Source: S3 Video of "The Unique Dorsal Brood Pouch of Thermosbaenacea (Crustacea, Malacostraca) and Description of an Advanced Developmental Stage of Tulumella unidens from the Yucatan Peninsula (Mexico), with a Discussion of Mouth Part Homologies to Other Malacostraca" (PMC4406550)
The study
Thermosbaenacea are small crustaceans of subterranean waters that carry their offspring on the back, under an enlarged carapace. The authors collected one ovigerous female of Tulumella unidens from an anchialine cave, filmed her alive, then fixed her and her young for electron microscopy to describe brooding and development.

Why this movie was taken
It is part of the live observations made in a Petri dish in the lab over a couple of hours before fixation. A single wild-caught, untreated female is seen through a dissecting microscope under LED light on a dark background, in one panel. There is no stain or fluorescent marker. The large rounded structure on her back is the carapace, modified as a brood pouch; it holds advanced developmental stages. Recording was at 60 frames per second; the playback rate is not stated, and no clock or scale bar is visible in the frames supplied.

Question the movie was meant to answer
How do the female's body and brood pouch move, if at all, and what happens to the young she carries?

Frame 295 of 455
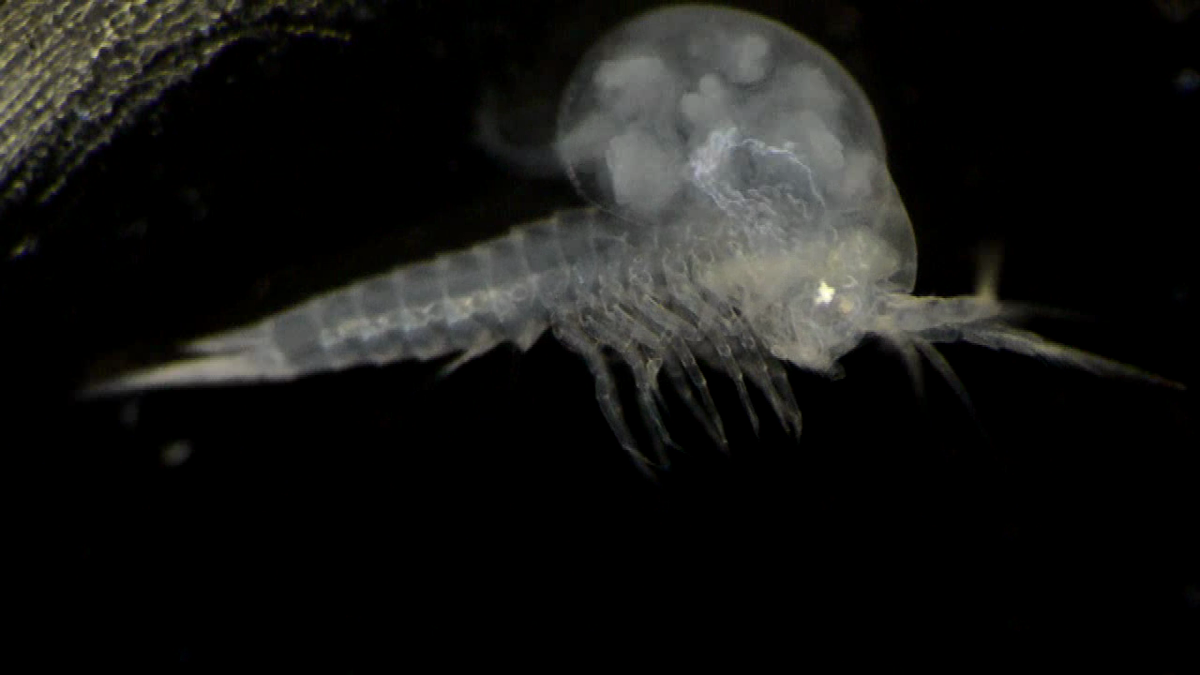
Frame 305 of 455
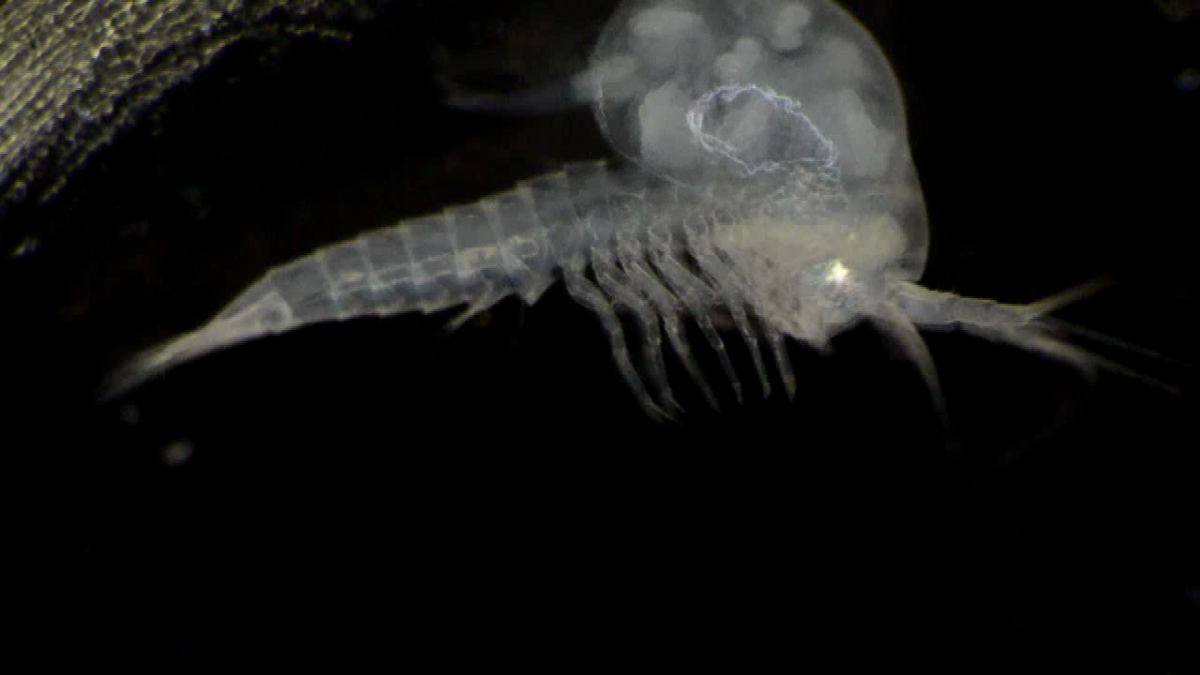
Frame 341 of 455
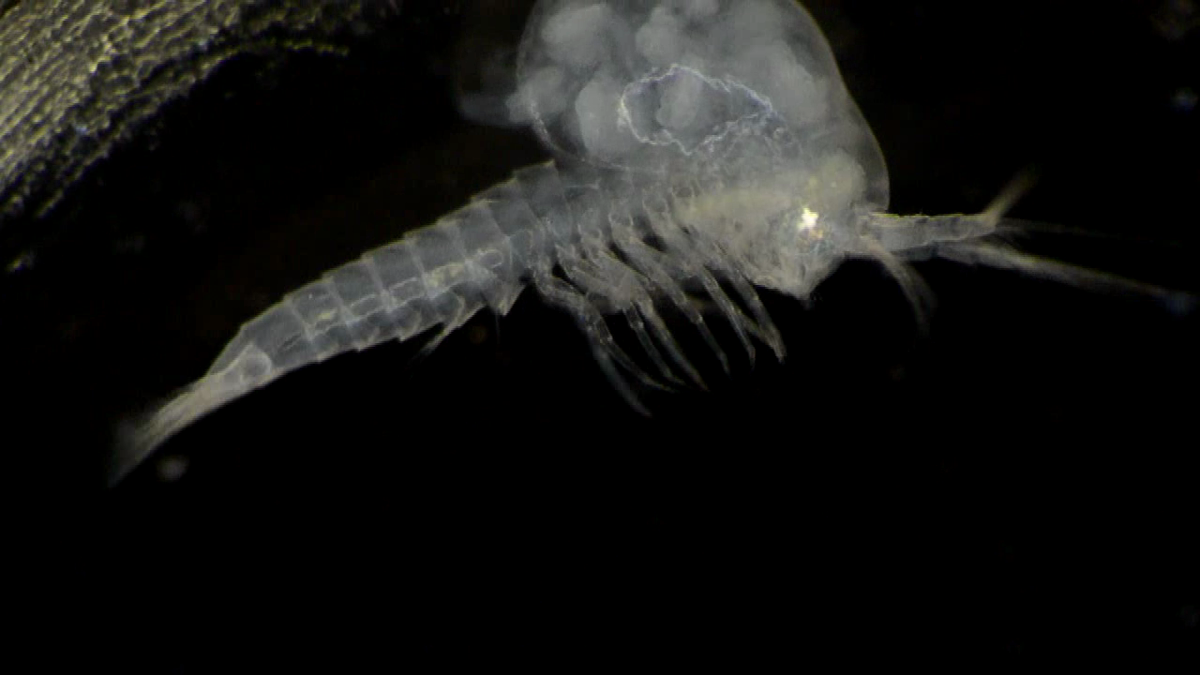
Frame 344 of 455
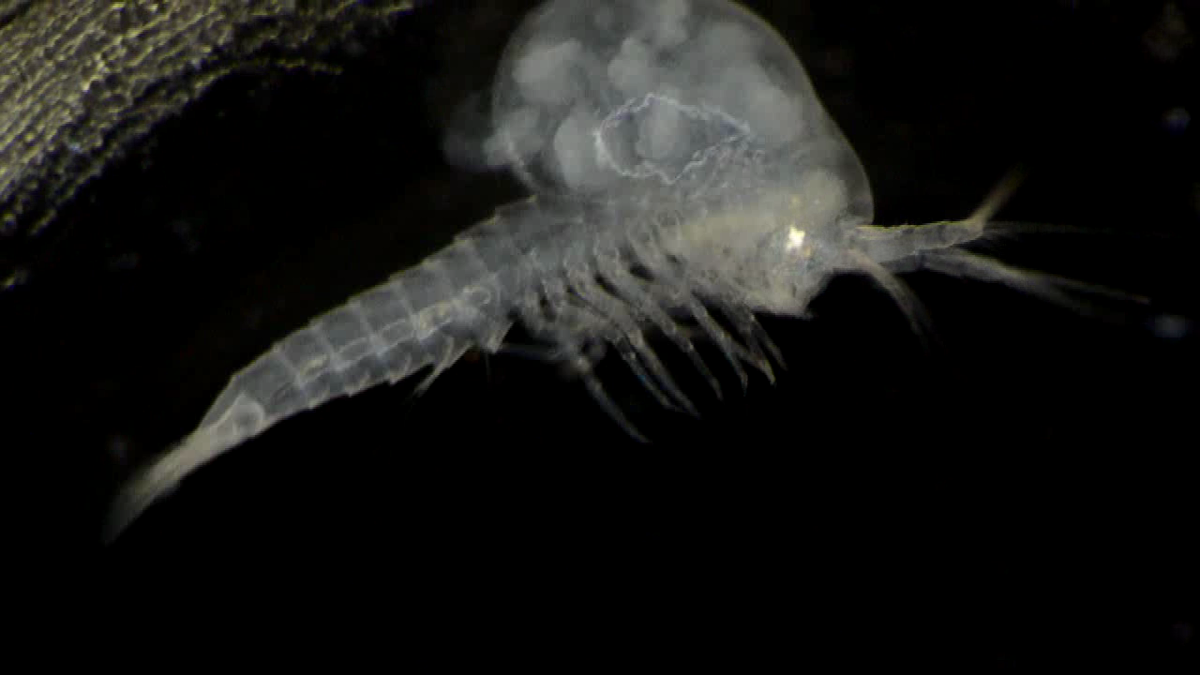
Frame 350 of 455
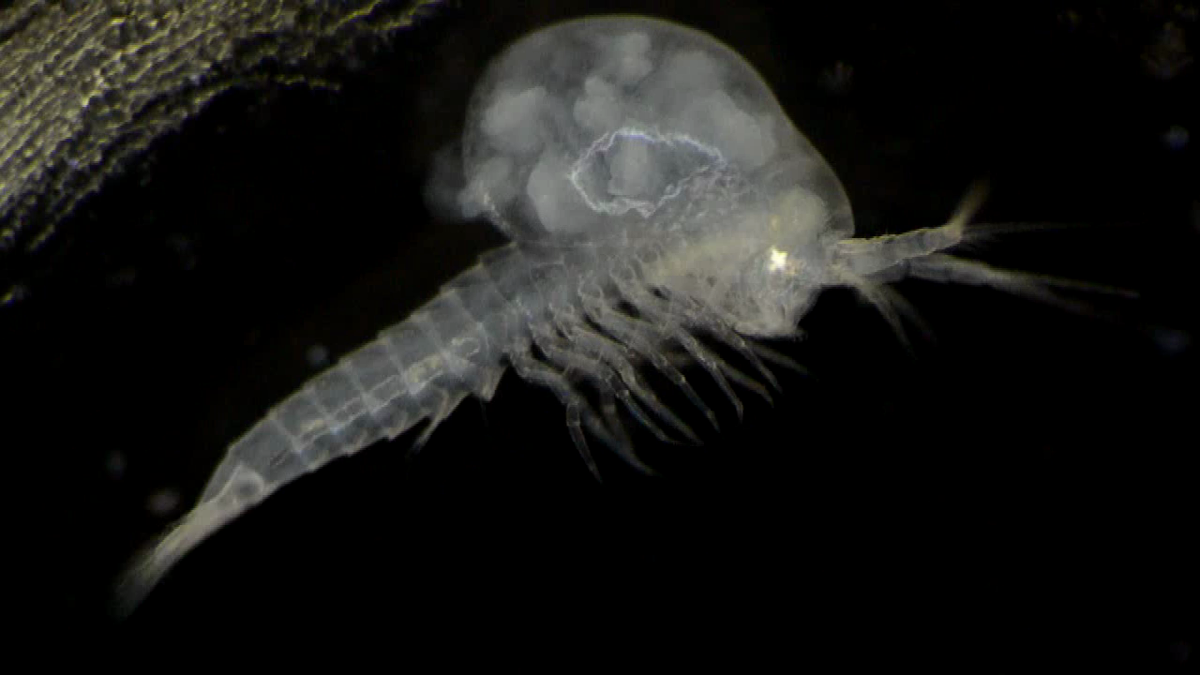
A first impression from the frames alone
A brooded juvenile unrolls its pleon out of the pouch and folds it back without leaving. Seen: a cloudy lump at the rear pouch margin opens into an upturned hook (about 276-295). By 305-308 it becomes a long tapering process with a forked end, reaching about 0.4 of a pouch length. It then droops, reverses its curve and shortens to a stub by 341. Its tip moves tailward against the background while the pouch first moves forward. Inference: this is a muscular juvenile extending and flexing its own pleon while its body stays lodged at the exit. Partial emergence with return would mean that late brood young are mobile and that the pouch is not sealed at the rear. It could be a release attempt, a posture change or a ventilating movement. The background mentions no such movement.

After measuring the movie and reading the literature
A brooded young unfolds and refolds its tail
A young cave crustacean lodged in the exit of its mother's back pouch unrolled its tail into the water and folded it again without falling out; the paper already pictures this moment as part of a release.

What was not testable comes first: nothing here separates the young's muscle from water drag, and the evidence is one excursion of one young in one captive female.

The event is real. At the rear edge of the brood pouch a pale lump opens into a hook, straightens into a tapering tail, droops, arches the other way and shrinks back. With the pouch registered, its reach behind the margin rose from 45 px at frame 277 to a peak of about 147 and fell to 46 by 352. At two of three thresholds nothing else in the movie exceeds 57 px; at the loosest, 79 against 149. The lump is outside the margin at frame 1 and at the end. The young therefore did not come out and go home: it was lodged in the exit, and only the tail moved.

It is almost certainly a young's hind body. A freed young in S5 passes through the same outlines, Fig 1B shows one with yolk at the exit and tail projecting, and the fixed young have such a tail. The marginal spines are short and point inward.

Whether it moved itself is less certain than the first reader thought. Change in reach follows the mother's speed (r = 0.44, above every circular shift). The fast extension falls on a lurch headward, and most of the refolding on two lurches tailward, as drag would give. In favour of self-movement, it began unrolling before the lurch, shortened slightly while she was still, and 8 of 8 other lurches gave no excursion, although the opening was often narrower then. Freed young flex unaided. I favour active flexion helped by water, about three to one.

It is not new. The authors print this moment as the third panel of Fig 1H, a female in the process of releasing a young. They say her flipping widens the opening beyond what the spines hold, that young flip the hind body inside and outside the pouch, and that laboratory conditions probably caused release. The gap did widen near frame 240, before the unrolling. Mobile late young and an imperfect seal are thus already stated.

What remains is a small correction to how the figure reads: in this clip the tail refolds and no release is completed. A regulated return or a ventilating role is unsupported. My searches found no other open account of thermosbaenacean release; the classic Thermosbaena papers could not be read.

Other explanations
1. Passive streaming and pushing of a limp but living young's tail by the mother's movement (about 20%). For: r = 0.44 and lurch directions as above. Against: slow unrolling before the lurch; 8 of 8 lurches elsewhere without excursion, though the young was then folded and often behind a narrower opening; free young flex unaided in S5.
2. Debris, carapace wall, marginal spines or maternal limb (about 3%). Against: spines are short and point to the body (Fig 4); the process joins a yolky lobe and matches the young in Fig 1B and S5.
3. Tilt or focus change as the whole cause (about 2%; likely a minor contributor). For: the process is blurred and partly out of plane. Against: its curvature reverses while the registered pouch keeps its pattern.

Failed release, posture change and ventilation cannot be told apart; ventilation has no support.

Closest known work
PMC4406550 (source, opened) is the nearest: same animal, same event, same flexion. Left as new: only that this clip ends with the tail refolded and no release. PMC12481149 (Tethysbaena scabra genome, opened): mentions the dorsal pouch only. PMC10748474 (Levant Tethysbaena, opened): brooding female and juvenile pictured; no emergence behaviour in the passages found. PMC3335407 (Porcellio post-marsupial stages, title and opening seen only): ventral marsupium, different system. Older Thermosbaena papers cited by the source could not be read.

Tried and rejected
Splice or duplicate frames: none in the interval. Threshold artefact: excursion survives three thresholds. My first claim that much of the refolding happened with a still mother: withdrawn; only 118 to 104 px did, and most of the rest came with lurches. Second excursion in S3: none. Tail outside the pouch in S1, S2 or S4: none seen; a faint blurred spot near the rear corner in S4 was not identified or counted. Resolving the fork as uropods: too blurred.

